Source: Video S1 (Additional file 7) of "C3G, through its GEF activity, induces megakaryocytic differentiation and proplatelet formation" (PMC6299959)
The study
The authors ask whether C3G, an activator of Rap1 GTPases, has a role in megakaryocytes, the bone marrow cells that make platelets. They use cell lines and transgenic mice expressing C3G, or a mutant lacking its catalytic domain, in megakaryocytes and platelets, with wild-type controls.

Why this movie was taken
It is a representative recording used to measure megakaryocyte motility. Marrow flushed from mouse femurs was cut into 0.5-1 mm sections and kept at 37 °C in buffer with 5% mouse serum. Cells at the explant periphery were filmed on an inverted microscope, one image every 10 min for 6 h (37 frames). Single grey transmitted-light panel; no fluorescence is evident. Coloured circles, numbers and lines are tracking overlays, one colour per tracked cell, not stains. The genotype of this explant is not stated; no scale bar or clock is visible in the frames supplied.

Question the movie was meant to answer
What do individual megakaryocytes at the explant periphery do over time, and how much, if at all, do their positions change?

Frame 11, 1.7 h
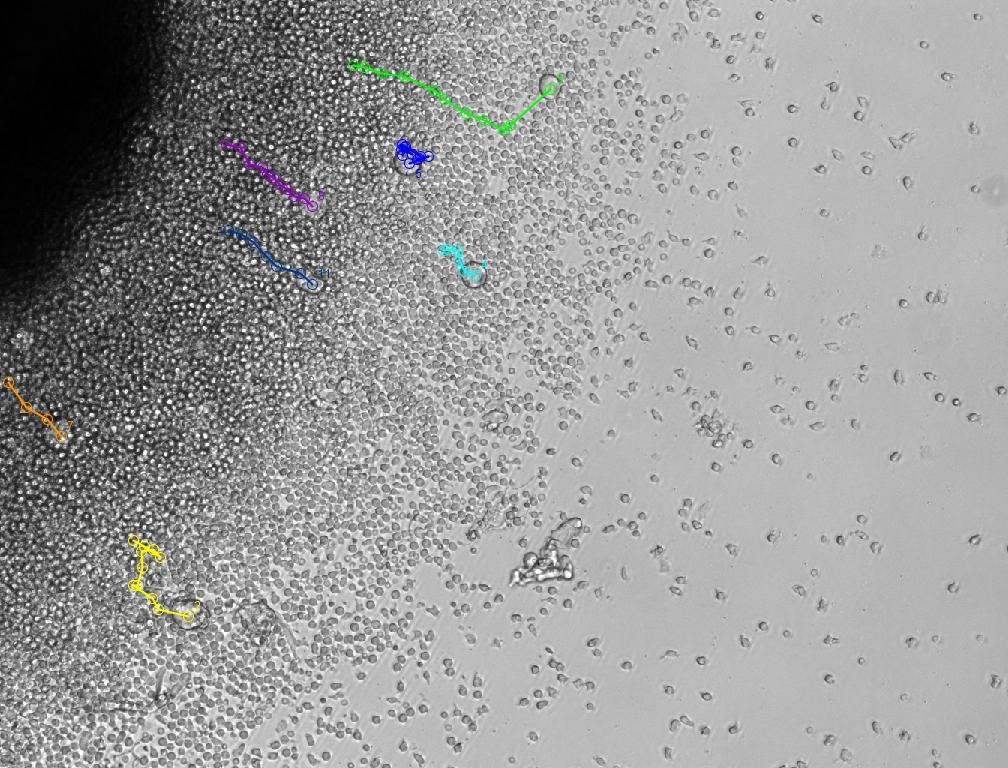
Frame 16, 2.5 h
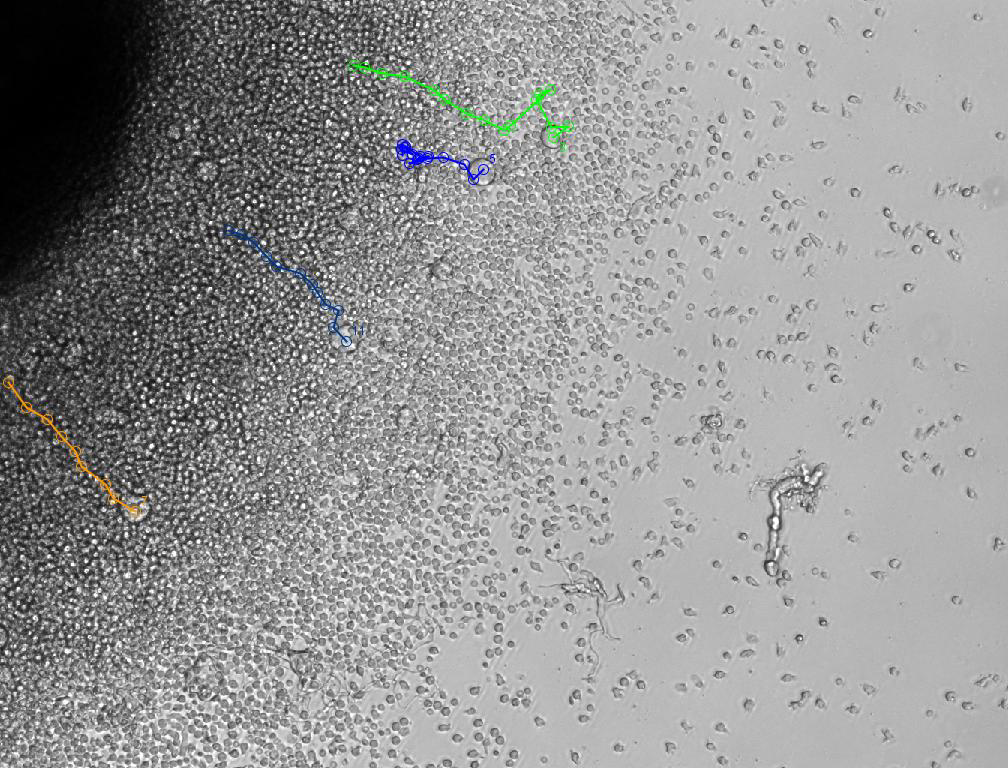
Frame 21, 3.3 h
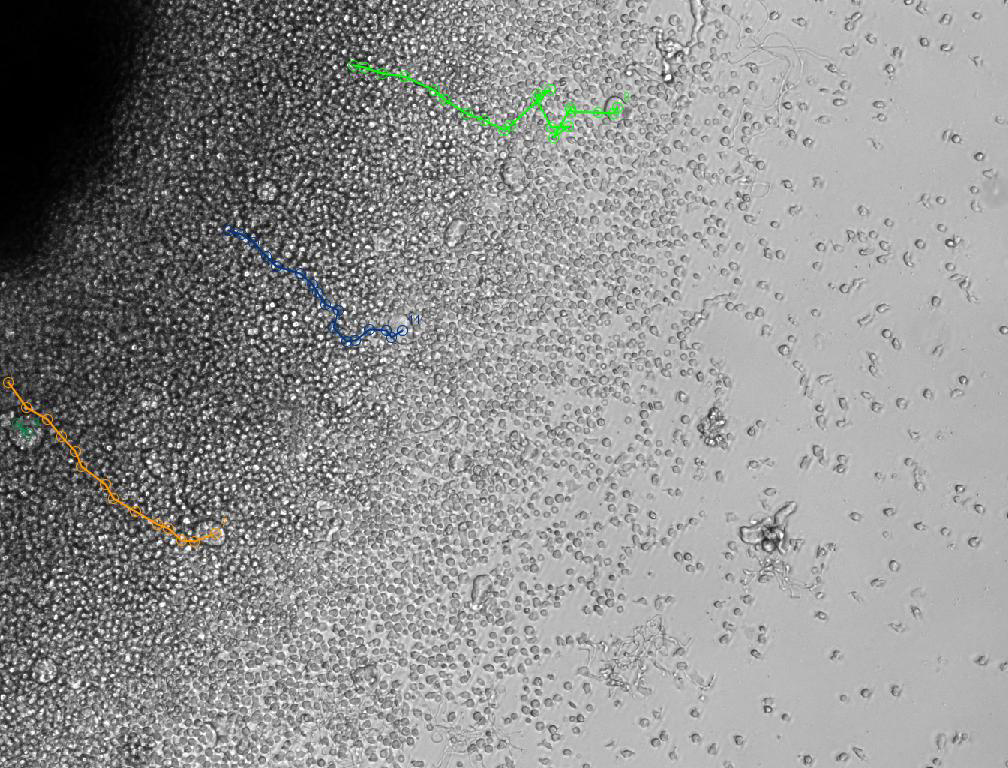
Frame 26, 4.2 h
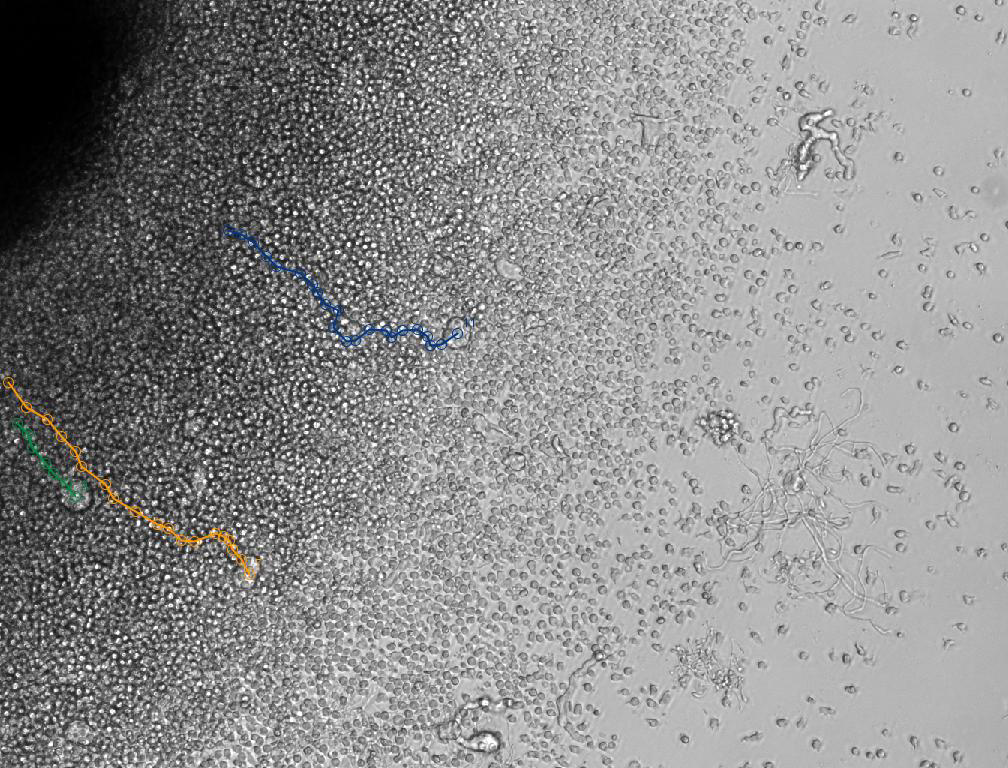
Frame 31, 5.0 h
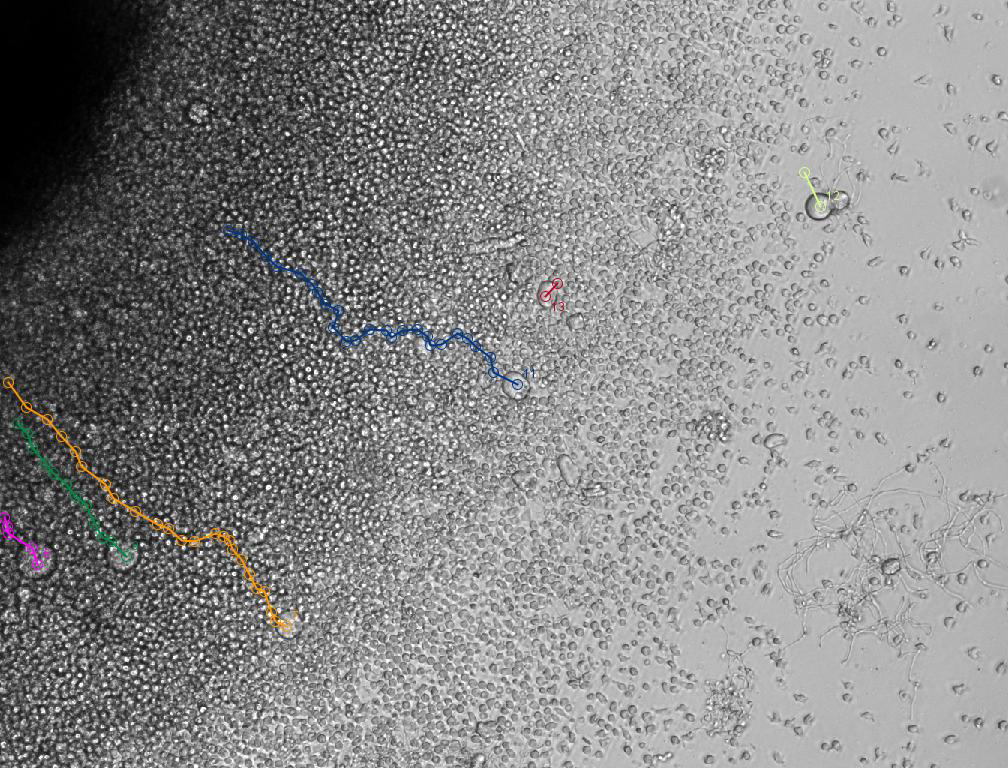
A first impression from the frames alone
Run, arrest, then proplatelets: the best proplatelet-bearing cell stops travelling for well over an hour before extending shafts. Seen: the mass moves quickly outward from about 1.5 to 2.3 h, by eye more than one megakaryocyte diameter per 10 min. It then stays within roughly a diameter until about 4.0 h while it stretches into a strand, folds, compacts and bursts into branches. The residual body then shifts outward by about two to three diameters and nearly stops again by 5.0 h. The notes explained this cell by loose attachment and fluid drift, but a freely drifting cell should not hold station while changing shape so violently. Inference: it attached at arrest, remodelled on an anchor and partly released afterwards. Adhesion gating of proplatelet formation is plausible from known integrin and Rap1 biology, but the movie does not test it.

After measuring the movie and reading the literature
Platelet-making cell halts, thrashes, then sprouts branches
One large bone marrow cell rushed outward, stayed in one area for about an hour while folding violently, then sprouted the branches that make platelets, but two other sprouting cells did not follow this order and another cell that stopped did not sprout, so stopping cannot be called the trigger.

No test of attachment can be run on this film, and the one positional check available went against a fixed anchor. What remains is a real but single sequence.

A many-lobed megakaryocyte enters open ground at about 1.5 h and travels 222 px between 1.67 and 2.17 h, in steps of 40-109 px per 10 min; a rounded megakaryocyte is about 25 px wide. It slows over half an hour, drawn out into a strand about 175 px long whose free end swings round. From 2.67 to 4.0 h its centroid stays within 17 px rms while the body folds, compacts and sprouts. Thick shafts appear at 3.5-3.67 h. Stage drift is 2-3 px at most in the best window.

Three details narrow the claim. The mass is not cleanly one cell: it touches a tracked megakaryocyte at 1.67 h, which then leaves, and it afterwards has a beaded skirt that lies apart by 3.67 h. Fine fibres project from the skirt from 2.3 h, so the shaft-free interval, 50-80 min depending on the start, applies only to thick shafts. The later shift of the body is about 110 px; whether the network moved with it could not be measured.

Is it anchored? Bounded motion during such reshaping suggests restraint. But the skirt, the obvious candidate tether, moves 10-31 px per frame from 2.3 to 3.67 h. Small cells show no shared current that stops with this cell, yet that test is weak and blind to flow above the plate. Entanglement, weak adhesion and fading drift all remain possible.

Does stopping lead to sprouting? The full order holds in 1 of 3 sprouting cells. Cell 10 goes from sphere to shafts within about an hour while still shifting, and the red-tracked cell sprouts without a preceding run. Of 2 lobed cells that ran and slowed, 1 sprouted; the other became a sphere and stayed so to 6 h. A filament mesh beside that second cell was probably there before it, but I cannot prove whose it is.

The source paper pools speeds and counts shapes in Fig 6; in what I read it does not order them in time, and the overlay does not track this mass. The nearest paper, on Rasa3 in the same type of explant, follows a released cell to proplatelets and finds that persistently adherent mutant cells fail. Human megakaryocytes can sprout in suspension or with adhesion blocked. Only the timing and violence of one cell's pause are left as new. Faster contact imaging of many cells would settle whether it recurs.

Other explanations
1. Stopping or attachment gates sprouting (about 8%). FOR: order in one cell. AGAINST: (a) the top-right lobed cell runs and slows while thrashing (segmented steps 68, 58, 65, 38, then 19, 9, 19, then 40, 9 px, frames 23-32), then is a sphere to frame 37. A filament mesh lies beside it and separates by frame 33; a mesh was present ahead of it from frame 18, so it is probably another cell's, but ownership is unproven. (b) Tracked cell 10 goes from sphere to protrusions by frame 12 and shafts by frame 15, still shifting 16-33 px per frame at frames 12-14. (c) The red-tracked cell spreads at frames 10-11 and has a filament network by frames 15-16 with no fast run beforehand (by eye). (d) Adhesion blockade can spare proplatelets in human cells.
2. Local drift above the plate that fades away from the explant (about 30%). FOR: a mesh also travels outward at frames 18-24; both lobed cells slow near x 780-800; the skirt keeps moving. AGAINST: no matching small-cell current. The injected 30% shift of (40,10) was recovered at (45,15), but weak drift would be missed.
3. Chance pause or shape-driven centroid noise (about 17%). FOR: n=1, gradual slowing. AGAINST: bounded for 80 min after a 222 px run.

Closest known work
Nearest, PMC4072513 (opened by passages): Rasa3 mice, same kind of marrow explant, bright field every 10 min; released megakaryocytes spread on the plate, one marked wild-type cell is followed to proplatelets and a mutant cell keeps adhering without forming them. Same: movement, adhesion and proplatelets in released cells. Differs: no stop-to-shaft timing in the passages read; persistent adhesion with over-active Rap1 goes with failure. Left as new: only the measured timing and violent reshaping of one cell.
PMC3335122 (passages): human megakaryocytes form proplatelets in suspension as well as on fibrinogen; integrin blockade stops spreading without significant loss of proplatelets. No explants or tracking.
PMC3667798 (passages): cites earlier work on megakaryocytes that adhere and translocate on von Willebrand factor under high shear, then form proplatelets. Imposed flow.
PMC12507435 (passages): matrix and integrin anchoring; explant release and proplatelet counts.
PMC2755112 (one passage): motility assayed in Dunn chamber, proplatelets on fibrinogen.
PMC11186502 (one passage): centrosome clustering before proplatelets.

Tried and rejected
Whole-frame difference as stop detector (overlay and apron growth dominate). Fixed-ring registration (cells cross it), replaced by median background. First small-cell analysis crashed, repeated with injected-shift control. Automatic outlines of the clump, cell 2 in the crowd, and the top-right cell before frame 23 merged with neighbours and were discarded. Network-with-body correlation failed (r below 0.1), so my earlier statement that the network moves with the body is withdrawn. Skirt as a fixed tether: rejected by its motion. Two more elongated bodies at the bottom (frames 24-29) could not be followed long enough to count. Link to refractile lobes at frames 8-9 left open.

